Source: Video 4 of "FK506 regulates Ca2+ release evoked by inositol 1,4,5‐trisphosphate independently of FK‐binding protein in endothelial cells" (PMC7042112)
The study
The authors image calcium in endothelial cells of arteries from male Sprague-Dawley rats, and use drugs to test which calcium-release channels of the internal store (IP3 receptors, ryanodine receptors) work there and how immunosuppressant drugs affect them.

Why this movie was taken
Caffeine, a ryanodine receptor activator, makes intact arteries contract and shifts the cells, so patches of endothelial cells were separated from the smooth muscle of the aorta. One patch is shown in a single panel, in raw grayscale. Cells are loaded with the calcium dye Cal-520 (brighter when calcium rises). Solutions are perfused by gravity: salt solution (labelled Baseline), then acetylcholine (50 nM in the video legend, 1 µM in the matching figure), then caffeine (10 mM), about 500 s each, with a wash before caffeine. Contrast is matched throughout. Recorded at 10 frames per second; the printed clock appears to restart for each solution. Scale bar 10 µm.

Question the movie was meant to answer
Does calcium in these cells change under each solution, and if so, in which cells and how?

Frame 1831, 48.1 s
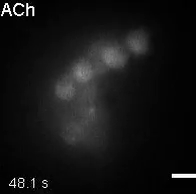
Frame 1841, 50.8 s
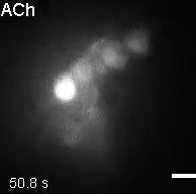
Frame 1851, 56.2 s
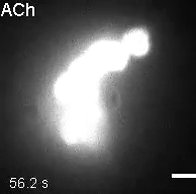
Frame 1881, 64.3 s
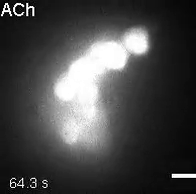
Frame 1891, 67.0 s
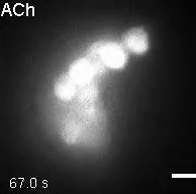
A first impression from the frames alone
The first cell to respond is not the one that oscillates, and its level appears to climb slowly instead. Seen: this cell saturates by 50.8 s while its arc neighbours stay far below saturation. It later shows no clear rhythm, while its neighbour repeatedly rises and falls. After the first decline it looks dim at 99–143 s and brighter by about 270–313 s. Established: in many cells stronger IP3 stimulation replaces calcium oscillations with a sustained raised level, with store-operated entry contributing. Inference: greater sensitivity to acetylcholine could explain both early onset and plateau-like behaviour, so leading and oscillating may be different ends of one sensitivity scale. Earlier drug arrival and slow focus change remain alternatives.

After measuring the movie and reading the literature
First cell to respond flickers least afterwards
In one cluster of six measured artery-lining cells, the first to light up with acetylcholine later flickered least, but its slow brightening was shared by another cell, and in an intact artery early cells gave more calcium peaks while other measures of flicker disagreed.

The tests that would settle the mechanism (many patches, several doses, reversed flow, no external calcium, a reference dye) cannot be run on these movies. What follows is one patch and six measured cells.

Seen: when acetylcholine arrives, one of the six goes first. At 48.1 s all are at rest, at 50.8 s only the end cell is clipped, at 53.5 s all are. Glare explains much of the others' small rise at 50.8 s. The lead is one 2.7 s sample and the followers cannot be ordered.

Seen: that cell then fluctuates least, 2.9% of its level against 12% in its arc neighbour and 10-12% in two more. It has 2 peaks above 10%, the others 31, 7, 16, 28 and 6. It is not silent: 5 peaks exceed 4 SD. One trailing cell is nearly as quiet.

Seen: the slow climb exists but is not the leader's own. The leader gains 7.8 +/- 1.2 counts, the third arc cell 8.9 +/- 1.7; both peak near 260 s, fall again, and correlate at 0.89. Focus is not favoured for these two cells but changes elsewhere in the patch.

Untested here, but approachable in Video S1 (intact mesenteric artery, 58-63 cells): whether early onset predicts weak oscillation. The answer depends on the measure. By peak count, no: the first cell of local six-cell groups had fewest peaks in 3 of 39 or 2 of 50 groups and most in 24 of 39 or 25 of 50. By relative amplitude it was weakest in 20 of 50 groups with background subtracted (chance 8.3), but 9 of 39 without (chance 6.5). Early cells also had larger first peaks, higher late levels and a larger climb, which fits part of the reader's sensitivity idea. So early mesenteric cells look like faster, relatively smaller oscillators on a raised level, not like this leader, which has few peaks and no special rise. The photolysis movie agrees with the reader but is confounded by uncaging position.

I therefore prefer ordinary heterogeneity (about 50%) over one sensitivity scale (25%): the first of six cells is the weakest with chance one in six. Drug arrival and edge position remain open, though the other end cell oscillates strongly.

The source paper does not describe the link in the passages read, and Figures 1-4 and both supplements do not plot it. The nearest opened work, PMC4836367, already shows sensitive cells responding first and later asynchronous oscillation. What is left is a single-cell anecdote.

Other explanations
(1) One sensitivity scale, C1 most sensitive (the reader's idea); about 25%. For: the S1 links of early onset with first peak, late level, trough climb, and locally smaller relative fluctuation. Against: early S1 cells give more peaks, whereas C1 gives the fewest; C1's late level is 8-17% over baseline, no higher than C3's; it leaves saturation before C2 and C3, though after C4 and C6. The S1 pattern (faster, relatively smaller peaks on a raised level) would fit high sensitivity but is not what C1 shows.
(2) Earlier drug arrival at an edge cell; about 15%. For: one-sample lead, edge position. Against: C5 about 21 px away lags. Flow direction not stated; untested.
(3) Few coupled neighbours at the end of the arc; about 10%. For: coupling-dependent oscillation in HUVEC (PMC4873241). Against: C4, the other end cell, oscillates strongly (1 of 2 end cells).
(4) Focus change, for the climb only: edge sharpness barely follows level in C1 (r 0.13) and C3 (-0.09), but does in C6 (-0.76) and C4 (0.41), and a bright spot among the trailing cells loses contrast (19.7 to 16.0) during ACh, so some focus change occurs and this is not excluded.

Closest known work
Nearest: PMC4836367 (opened, passages): intact rat artery; ACh latency and amplitude differ by cell, sensitive clusters with denser M3 receptors activate first, later oscillations are asynchronous. Left as new: only that the first cell of one dissociated aortic patch is the weakest oscillator of six.
PMC4873241 (opened, passages): HUVEC with histamine; oscillation depends on number of coupled neighbours and is unsynchronised; no onset-order link seen.
PMC9506623 (opened, passages): islet first responders are distinct from leaders of later oscillation. Same separation of roles; different tissue, stimulus and electrical coupling, and those first responders were not said to stop oscillating.
PMC4580325 (not opened, listing): cell density shifts HeLa cells between oscillating and sustained responses.
PMC7042112 (source, opened, passages): heterogeneity plotted, not this link.

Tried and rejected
Half-maximum onset in S1 depends on response shape: it gave no link with absolute oscillation (rho 0.0), but later cells had more oscillation relative to first peak (0.34, p 0.007), which favours the reader. Threshold onset favours larger responders; so partial correlations were run: onset vs relative fluctuation is weak and turns slightly positive given initial peak (0.14 to 0.21), onset vs peaks stays negative. Relative-prominence peak counts: -0.18 (p 0.17) raw, -0.44 background-subtracted. S2 trend not used as evidence (rho 0.61-0.77 in the reader's favour, but early cells are probably the directly uncaged ones). No identical frames. Peak height at 53-62 s not measurable (clipped). ACh-caffeine levels not compared: patch moved and dimmed across the wash.

